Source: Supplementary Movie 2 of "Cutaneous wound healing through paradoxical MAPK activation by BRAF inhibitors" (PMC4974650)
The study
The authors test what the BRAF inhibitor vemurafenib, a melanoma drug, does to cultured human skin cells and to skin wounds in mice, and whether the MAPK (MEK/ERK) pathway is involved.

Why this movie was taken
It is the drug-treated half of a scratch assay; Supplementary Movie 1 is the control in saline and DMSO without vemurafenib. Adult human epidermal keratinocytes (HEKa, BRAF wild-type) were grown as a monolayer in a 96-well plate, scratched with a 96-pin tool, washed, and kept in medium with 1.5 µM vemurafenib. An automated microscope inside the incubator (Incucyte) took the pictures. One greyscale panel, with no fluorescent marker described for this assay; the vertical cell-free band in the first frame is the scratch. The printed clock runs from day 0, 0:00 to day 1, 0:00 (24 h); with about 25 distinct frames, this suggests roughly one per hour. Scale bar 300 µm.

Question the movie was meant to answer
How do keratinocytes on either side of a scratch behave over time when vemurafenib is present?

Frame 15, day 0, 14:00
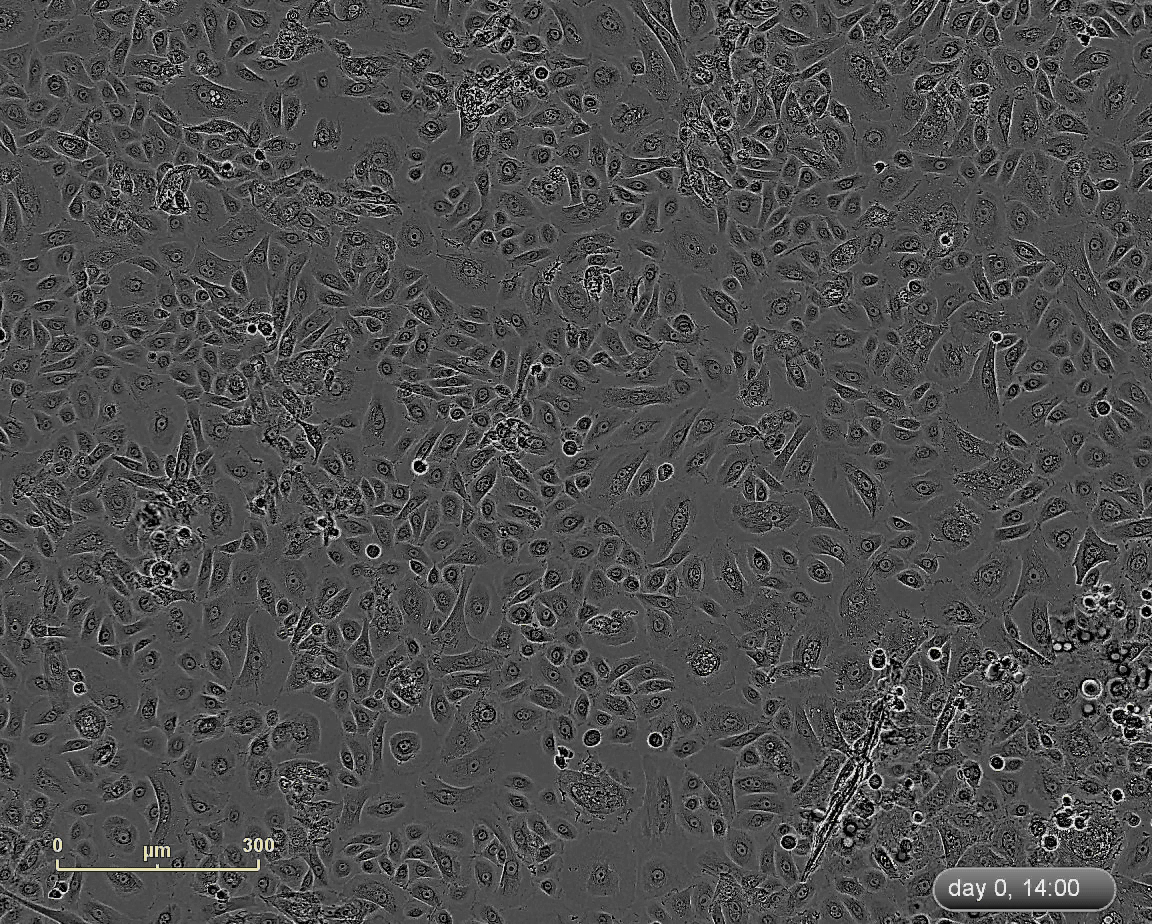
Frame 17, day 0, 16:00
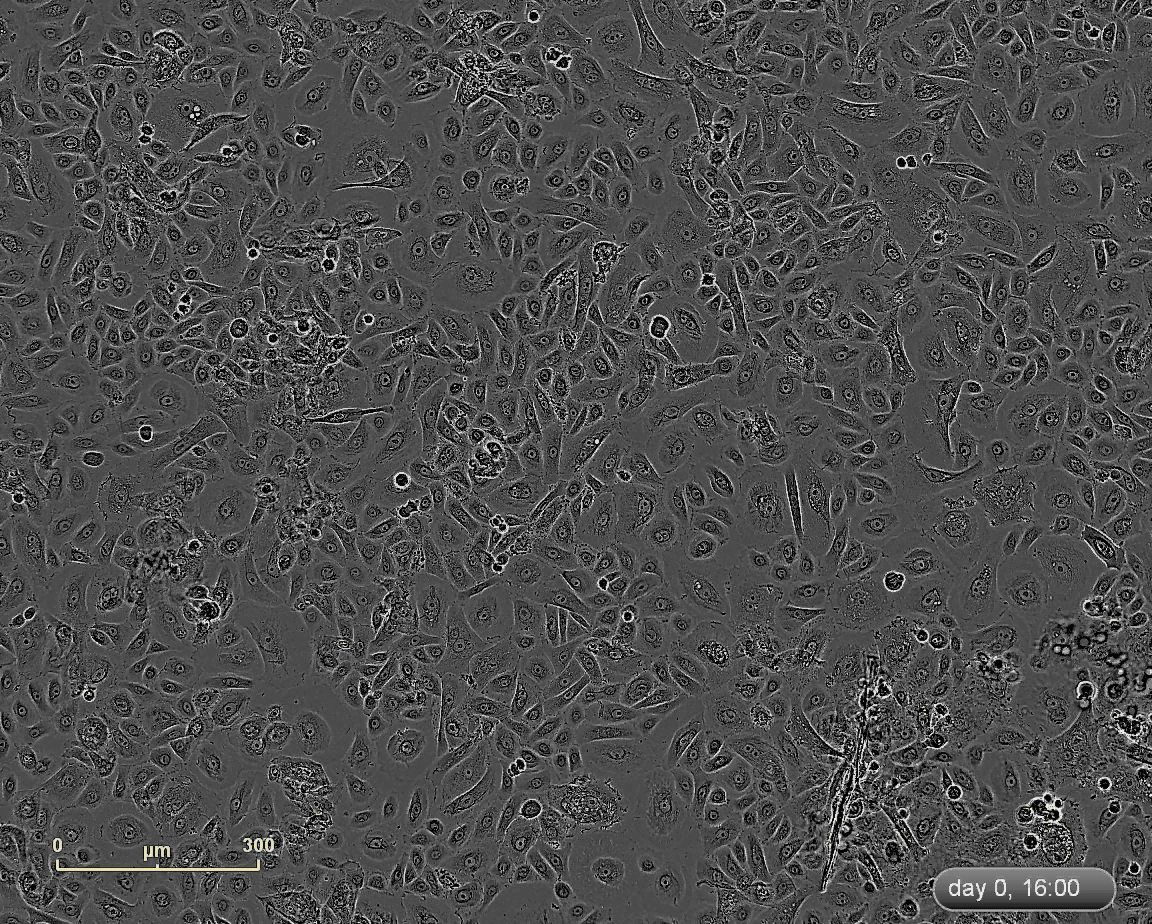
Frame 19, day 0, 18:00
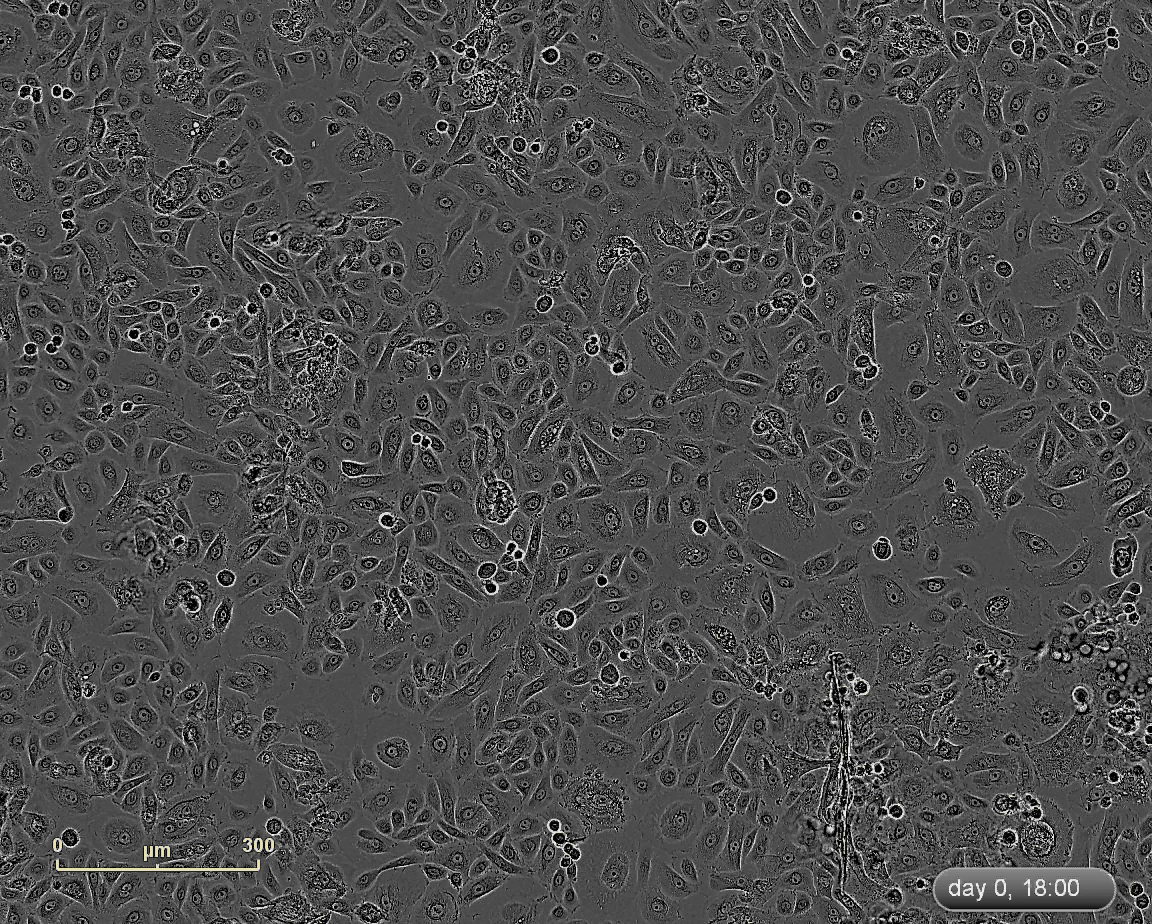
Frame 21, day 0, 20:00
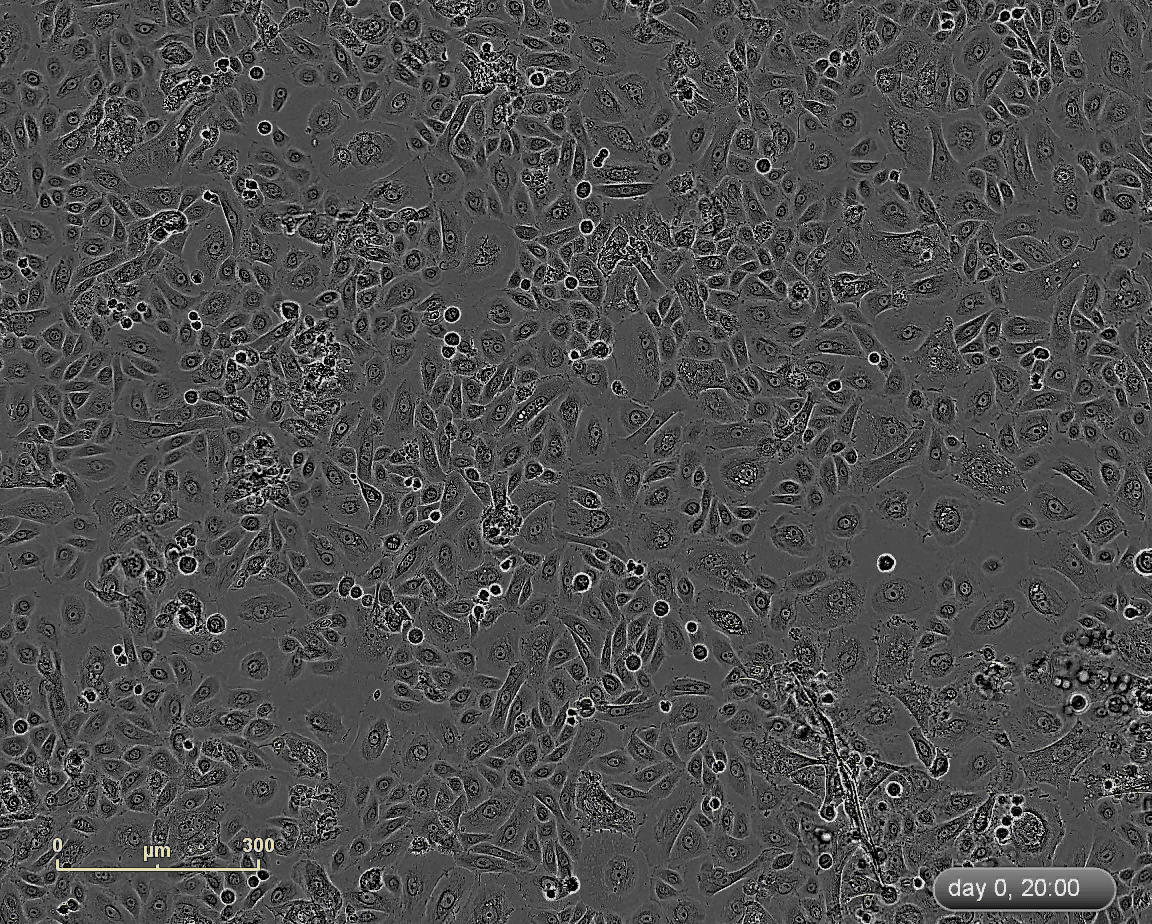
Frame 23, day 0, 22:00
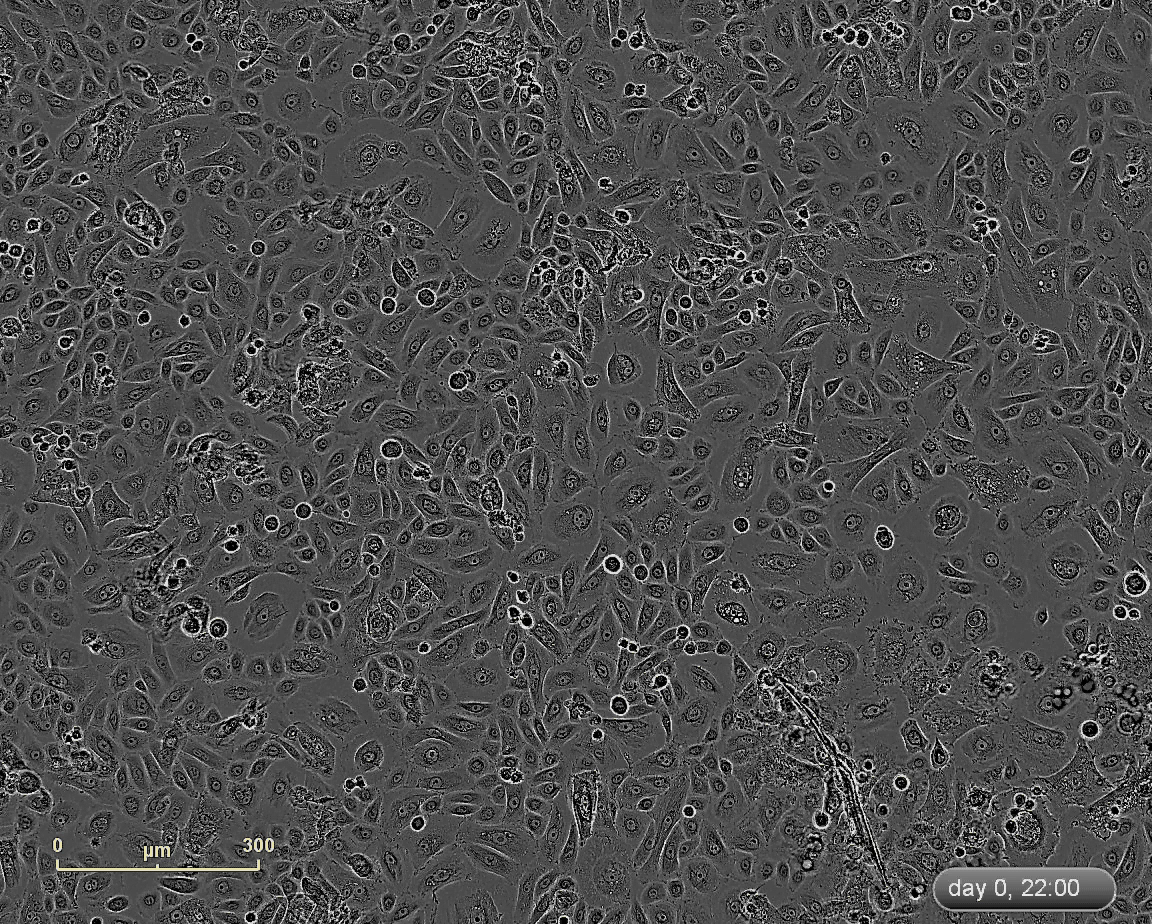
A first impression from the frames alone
Late, field-wide rise in rounded cells, with a jump between 22 and 23 h. Frames: rounded cells and doublets are few at 14 h, clearly more numerous from 17-18 h and abundant at 23-24 h, across the field rather than at the old wound. The notes count about half as many again between 22 and 23 h, and few in the control. Some singles become doublets. Inference: a partly synchronous division wave is plausible, since release from crowding with growth signalling can drive cells from G1 to mitosis over roughly this delay. Mitotic delay, detachment or a disturbance of the well around 23 h are alternatives.

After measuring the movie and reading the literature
Skin cells round up late, after gap closure
In one drug-treated well, ball-shaped cells begin to increase around 17 hours, well after the scratch has closed, and are six to seven times as many by 23-24 hours; a few are seen to divide, more are seen to stay round for hours, and most cannot be followed, so calling it a wave of cell division goes beyond the pictures.

What could not be tested comes first: the movie has no marker of division or death, one well per condition and one picture per hour. Synchrony and cause remain open.

What is seen. Keratinocytes in the treated well close the scratch by about 9-10 h. From about 17 h, cells across the whole field turn into bright-haloed spheres and doublets: 12 at 14 h, 29 at 17 h, 53 at 22 h, 84 at 23 h, 76 at 24 h. They are not gathered at the old wound. Contrast drifts upward, but rescaling the pictures leaves the rise. The untreated well stays at 5-9 hits late on. It is an imperfect comparison: its cells are static and vacuolated, its gap is open and speckled, and the detector misses some round cells there.

The jump between 22 and 23 h is in the counts, but a stricter threshold gives a climb (15, 26, 32), and it is a single interval. I keep "steep late rise" and drop "step".

What the spheres are. In 80 objects scored in shuffled order, smooth singles or doublets made up 5 of 12 before the rise and 38 of 68 after it began; the rest were small, ragged or clustered. So both kinds become commoner. Of about 44 large round cells followed over neighbouring frames, 5 clearly became a pair within an hour, about 10 stayed round for three frames or more, and most could not be resolved. Normal divisions finishing between pictures would be missed, so 5 is a floor; but the long-lasting spheres are not ordinary mitoses and speak against a clean division wave. A rough cell-number proxy rises 18% from 12 to 24 h, steadily.

Conclusion. Division is probably a substantial part (0.6), mixed with shed, dying or delayed cells. A synchronous wave is unlikely on this evidence (0.1).

The source paper reports raised pERK and Ki67 in treated cells, but its scratch curve ends at 14 h and its images at 12 h, and the text does not mention late rounding. In this well closure came before the rise, so these late cells did not close the gap (inference).

Nearest precedent: serum-restarted HaCaT sheets move at 8-16 h and divide from 25-30 h (PMC6131553). What is left as new is modest: late field-wide rounding in one vemurafenib-treated well. Phospho-histone H3 and caspase staining at 12, 18 and 24 h, with MEK-inhibitor and unscratched treated wells, would decide it.

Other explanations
1. Shedding or death as the main cause, about 0.2 (certainly a contributor). For: 30 of 68 objects at 18-24 h small, ragged or clustered; dark chains that persist and move. Against: pairs form in 5 of 44; cell-number proxy does not fall. No death dye.
2. Mitotic delay or slow exit so that round cells pile up, about 0.15. For: about 10 of 44 stay round for 3 frames or more. Against: only 9-18% of hits from 18 h have a hit within 10 px an hour later, versus 1-4% by chance, a weak test because cells drift.
3. Disturbance of the plate near 23 h, about 0.03 for the whole rise, about 0.1 for the extra step. Against: rise begins at 17 h; control does not react at the same clock time. Shared plate not known.
4. Focus or contrast change, about 0.02. Against: rescaling test, no contrast step.
Separately, a well difference not due to the drug could explain treated versus control, about 0.2; one well each.

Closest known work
PMC6131553 (opened, passages), nearest: starved HaCaT keratinocyte sheets given serum migrate fastest at 8-16 h and begin dividing at 25-30 h by phospho-histone H3. Same: movement first, sheet-wide division later. Different: serum trigger, starvation, no scratch or BRAF inhibitor, a marker for mitosis. Left as new: only the late, field-wide rounding in one vemurafenib-treated scratched HEKa well, from 17 h.
PMC4974650 (source, opened): same cells, drug and movie; Ki67 and pERK up; no time course of division.
PMC3814616 (opened, passages): BRAF inhibitors raise ERK and suppress UV-induced apoptosis in normal keratinocytes; PLX4720 gave cSCC and HaCaT lines no growth advantage. Speaks against assuming that the drug class always drives division, and somewhat against death.
PMC11601706 (opened, passages): BRAF inhibitors activate ERK in normal keratinocytes and disrupt junctions; could favour shedding.
PMC8686565, PMC8842679: titles and openings only.

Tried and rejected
First detector script gave no output, replaced. Contrast and duplicate frames tested and rejected as cause. A growing share of dividing-type cells: not supported (singles 14 of 32 at 13-19 h, 18 of 48 at 21-24 h; with doublets 17 of 32 and 26 of 48). Persistence by nearest neighbour: weak because cells drift. Second, independent draw of 24 fate panels added 2 new clear pairs and about 7 long-lasting spheres, so confidence was lowered. Correcting the control for cell-covered area by texture failed, because specks in the gap count as covered. Searches for time-lapse of mitotic rounding in BRAF-inhibitor-treated keratinocytes found none; nor did three on division timing, apart from PMC6131553.

